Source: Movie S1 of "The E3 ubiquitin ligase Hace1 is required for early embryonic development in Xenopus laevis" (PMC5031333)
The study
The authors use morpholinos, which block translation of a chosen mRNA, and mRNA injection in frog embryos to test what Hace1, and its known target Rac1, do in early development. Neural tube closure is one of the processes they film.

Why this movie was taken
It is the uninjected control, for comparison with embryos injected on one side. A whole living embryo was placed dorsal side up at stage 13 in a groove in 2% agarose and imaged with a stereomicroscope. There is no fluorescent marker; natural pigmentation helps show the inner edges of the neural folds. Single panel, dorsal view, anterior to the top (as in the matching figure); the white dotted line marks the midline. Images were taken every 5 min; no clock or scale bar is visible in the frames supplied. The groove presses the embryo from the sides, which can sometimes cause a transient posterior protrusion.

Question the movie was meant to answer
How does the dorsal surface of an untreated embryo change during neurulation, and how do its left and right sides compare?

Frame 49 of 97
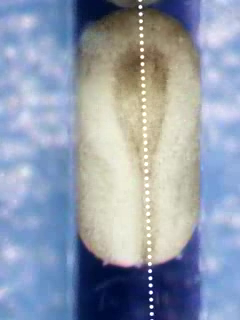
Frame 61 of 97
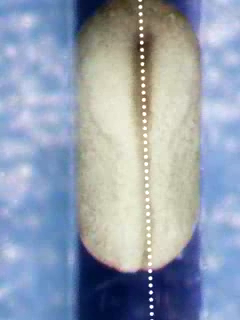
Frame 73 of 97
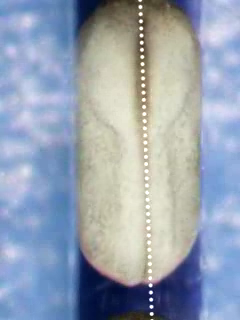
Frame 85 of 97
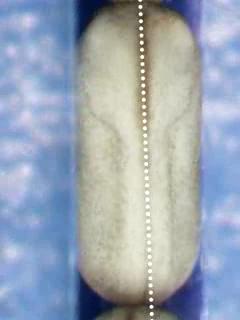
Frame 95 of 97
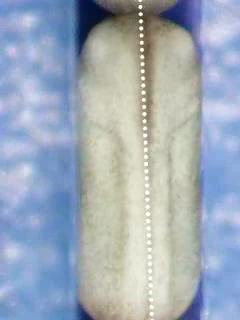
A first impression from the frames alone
The pigmented slit shortens forward, then its rear end stays at one axial level for almost three hours. Seen: between about frames 47 and 61 the rear tip of the dark keyhole retreats toward the head. From about frame 61 to 95 it stays near the level of the cranial creases, although the trunk behind lengthens. Known: a neural opening that closes by zippering should keep shortening. Inference: the dark slit may mark a regional pigment or constriction domain (a brain/trunk boundary) more than an open gap, or closure may change from zippering to side-to-side closure at that boundary. This would explain why the slit has looked unfinished since frame 61, and it matters if slit length or darkness is used to score closure defects.

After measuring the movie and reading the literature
Brain slit's retreat is mostly tissue transport
In one untreated frog embryo, at least half of the late forward retreat of the dark brain stripe's rear end is tissue moving forward, and the stripe afterwards narrows while its end creeps forward only slowly.

When a frog embryo closes its neural tube, the open plate narrows to a dark keyhole and then to a dark line over the future brain. The first reader saw the rear end of this line retreat and then hold its level for almost three hours, and suggested that it marks a region of tissue more than an open gap.

What cannot be tested comes first: the movie has no regional marker, section or depth, so neither the cause of the darkening, nor a brain/trunk boundary, nor closure beneath the surface can be shown.

The movement itself is mostly as described. With the dotted line masked, the tip moves from y=152 at frame 51 to 122 at frame 69, holds at 122-128 to frame 89, then slides back to 143 as the embryo shifts. The retreat lasts longer, and the plateau is shorter, than stated.

The flank skin was then followed with a tracker that recovers imposed motion to within 0.1 px. From frame 57 to 69 the tip moves 12-16 px in the image but only 0-8 px relative to tissue: transport supplies half or more in 8 of 8 measurements. Tissue at and behind the tip stretches about 1.7-fold over frames 45-61, against 0.9- to 1.3-fold ahead of it. Other measurements go against a strictly fixed edge: about 14 px of true shortening in frames 51-57 (by a measure biased toward fixity), and a slow forward creep of 6-13 px in frames 61-89. The slit meanwhile narrows from 35 to 12 px at one head level and is brown; behind it a faint seam fades in place. Narrowing from the sides with a slowly shortening end fits best.

The other embryos do not repeat the steady level (0 of 2). In the Hace1 knockdown embryo transport again supplies about half or more of the movement, but the edge wanders relative to tissue. In the Rac1-V12 embryo the trunk-long seam truly retreats. The pattern therefore differs among three embryos, one per treatment, and treatment cannot be separated from individual variation.

The paper does not report this. Its score is fold distance at 60 min, not slit length, and Figs 5-7 do not show the rear end. The nearest work, PMC9340557, already shows head tissue pushed forward by posterior elongation. What remains is a modest caution: the tip's position in the image mixes tissue transport with closure. Sections with F-actin and regional markers, in several untreated siblings, would be needed to say more.

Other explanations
1. A closure front that advances and then slows (about 0.2). For: true shortening of about 14 px before frame 57 and 6-13 px in frames 61-89; the Rac1-V12 seam shortens from behind. Against: half or more of the frame 57-69 retreat is transport; the seam behind the tip fades at y=170 and 190 within the same few frames.
2. Inherited pigment gradient sets where the line is visible (about 0.15 alone; probably contributes). For: weak gradient at frame 37, red/blue 1.21 at y=60 and 1.12 at y=190; a graded edge; the Rac1-V12 embryo has a pale plate, dark fold edges and a trunk-long seam. Against: at frame 37 the midline is not darker than the flanks at y=60-90, so the dark line forms during folding.
3. Shadow in a deeper head groove. For: darkest where folds are tall. Against: brown colour, red/blue up to 1.95 against 1.18 beside it. A contribution is not excluded.
4. Measurement artefact. The tracker passes a synthetic test and four thresholds agree in sign for frames 57-69; the dotted line is masked. The exact tip is threshold dependent.
5. Open gap. Not testable from the surface.

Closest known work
Nearest: PMC9340557 (opened), X. laevis live tracking: posterior plate lengthens, anterior plate keeps its geometry and is pushed forward, constriction starts together along the plate. Same: forward transport of head tissue with stretch behind. Left as new: only that this transport explains half or more of the late apparent retreat of the pigmented slit in one embryo.
PMC9010020 (opened), X. tropicalis: anterior cells constrict widely and gradually, posterior cells fewer and later. Same: a head/trunk difference that could give a darker head line. Differs: no pigment edge in the passages read.
PMC5106510 (abstract only): cell mechanics of Xenopus closure.
PMC8126771, PMC7008250 (abstracts only): mouse hindbrain gap closure and spinal zippering, the contrasting mode.

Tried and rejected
Rejected: my first claim that the edge is fixed in the tissue and repeats in the HACE1 MO embryo. It rested partly on the half-drop measure, whose windows are set in tissue coordinates and favour a fixed edge. Fixed thresholds show a slow creep in the main movie and a wandering edge in the HACE1 MO movie. The single-frame HACE1 MO tracks in a check are also rejected: smoothing in time removed stage jumps of 6-12 px at frames 57, 70 and 76; a check uses no time smoothing. Other failures: the first tracker clipped at 2 px/frame; the tip trace before frame 51 is misled by the wide keyhole; one script stopped on an index error and was rerun; crease tracking jumped between edges. The Rac1-V12 seam serves as the positive control for true retreat. Searches found no earlier report of the slit's rear end, in open papers only.

